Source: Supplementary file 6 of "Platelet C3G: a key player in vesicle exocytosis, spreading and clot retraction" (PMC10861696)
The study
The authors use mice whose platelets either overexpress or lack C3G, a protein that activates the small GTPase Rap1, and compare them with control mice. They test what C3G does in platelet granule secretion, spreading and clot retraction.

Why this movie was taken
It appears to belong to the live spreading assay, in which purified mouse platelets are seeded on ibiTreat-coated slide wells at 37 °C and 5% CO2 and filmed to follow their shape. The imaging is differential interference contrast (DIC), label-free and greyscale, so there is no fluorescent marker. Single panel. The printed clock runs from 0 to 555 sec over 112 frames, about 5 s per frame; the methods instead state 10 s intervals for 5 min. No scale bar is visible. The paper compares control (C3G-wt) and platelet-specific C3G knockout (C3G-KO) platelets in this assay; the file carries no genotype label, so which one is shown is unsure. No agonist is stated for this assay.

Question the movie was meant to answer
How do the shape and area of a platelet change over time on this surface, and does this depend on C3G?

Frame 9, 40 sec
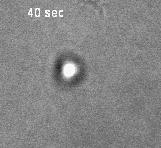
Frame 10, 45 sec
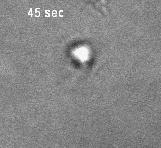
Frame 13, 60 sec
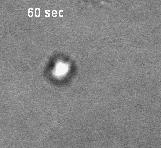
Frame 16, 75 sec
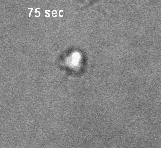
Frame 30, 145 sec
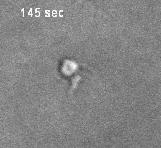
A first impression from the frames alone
The first two processes sweep around the body with moving tips, so they are not simple fixed anchors while the cell slows. Seen: lobes appear at 80-85 sec and two processes by 95-100 sec. The pair then points in steadily changing directions, about 150 degrees clockwise by 145 sec. The visible process ends travel farther than the body centre does, and body drift falls over the same period. Inference: if the tips were glued down, the body should orbit the tips; instead the tips orbit the body. The slowing may therefore come from a single pivot contact under the body, or from drag near the plastic, with the processes probing the surface. This refines the notes' idea of a pivoting filopodial tether. Known: the notes cite work on human platelets whose filopodia tap the surface before arrest.

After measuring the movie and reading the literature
Apparent sweep is mostly processes being replaced
In one settling mouse platelet, the first processes seem to swing round the cell, but tracking shows that early ends stay in place while the body moves past them and that new processes then appear further round.

What cannot be tested here comes first. DIC does not show whether a process touches the plastic, no other movie catches a platelet at this stage, and this is one cell of unstated genotype. Adhesion, the cause of slowing and any C3G role are therefore untested.

A platelet drifting near plastic puts out its first processes at 80-100 s and stops wandering. The first reader saw them point in steadily changing directions and concluded that moving tips orbit a body held from beneath. The change of direction is real: bearings go clockwise from +148/+110 degrees at 85 s to -59/-76 at 145 s, while body steps shrink from 9-21 px to about 1 px.

But the tips do not simply orbit. From 85 to 110 s two ends stay within 1.5-1.8 px rms while the body covers a 20 px path; relative to the body they scatter by 3.9-4.0 px. Seen from one of them, the body swings 40 degrees. A later site, at 135-205 s, is modestly steadier in image coordinates (1.70 against 2.59 px). It rises in 15 of 15 frames above background as an earlier process fades, and three processes are present together at 130-135 s. So part of the sweep is one process giving way to another. These are outcomes the reader said would refute the idea.

The evidence is not one-sided. Only 3 of 5 sites favour fixed ends. The two at 115-140 s follow the body as well or better. With unselected peaks, fixed beats body-following 17 to 6 in frames 18-29, but there is no consistent preference in frames 24-29 or 30-42, and few peaks match closely. Annulus correlation nearly ties fixed with body-following (0.61, 0.59). It does argue against steady rotation (0.47), and the same test recovers a synthetic rotating pair at 0.90. The step near 110-115 s falls in one 5 s gap and could be a slip or whip of the same process.

My reading, about 60%: short-lived processes replaced in turn, the first acting as temporary fixed points. The consistent direction may be chance in one cell.

The paper uses this assay for area; Fig. 3A gives snapshots and area bars, Fig. 4 fixed-cell phases, Fig. 5 granules. None follows processes. Human platelets are known to extend filopodia while translocating, then tap and attach before arrest (PMC7281675). What is left is a small single-cell detail. The original claim should be dropped.

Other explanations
1. Mixture: early ends fixed, then release, slip or whip of the same process between B and C (frames 23-24, one 5 s gap), and re-attachment: about 20%. For: C and D do not show fixed ends; B to C cannot be resolved. Against: C and E are seen together, so the last step is replacement.
2. Steady rotation of the cell carrying the same two processes about a contact under the body (first reader): about 8%. For: consistent clockwise direction; body-following fits C and D. Against: A and B stay put as the body moves; rotating model usually worst.
3. Active sweeping of the same filopodia, as described in other cells: about 7%. Against: coexistence and fixed dwells; B to C not excluded.
4. Halo or focus effects as the whole explanation: about 5%. Halo maxima at r 15-18 px do occur (left-side peaks after 155 s) and weaken the unselected-peak test; the filament shapes and z of 6-14 argue against it for A, B, C and E.

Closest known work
Nearest: PMC7281675 (passages opened). Same: platelets put out filopodia while still translocating, become stable roughly a minute later, and filopodia repeatedly attach and detach before lamellipodia; DIC and IRM. Differs: human platelets on collagen IV or fibrinogen; no account in the passages read of the body swinging about fixed ends or of successive sites round the body. What is left as new is only that detail, in one mouse platelet on ibiTreat.
PMC5668372 (passages opened): platelet filopodia pull fibrin hand over hand by sequential extension and retraction; in clots.
PMC8960877 (passages opened): filopodial tips sweep and rotate in several other cell types; the rival the tracking does not favour.
PMC4776100 (passages opened): platelet filopodia endpoints tracked, persistent or quickly vanishing; adherent cells.
PMC9139458 (passages opened): filopodia in human platelet haptotaxis; adherent cells.
PMC13385270 (abstract opening only): anchored platelet tethers under flow.

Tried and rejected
Claim of fixed ends at all sites: dropped after a check (C and D do not support it). Annulus correlation as proof of anchoring: rejected, fixed and body-following nearly tie. Drift correction from the neighbour platelet: correlation too low from frame 33. First body tracker jumped to a lobe at frame 18; replaced. Files 1-4 as controls: wrong assay.

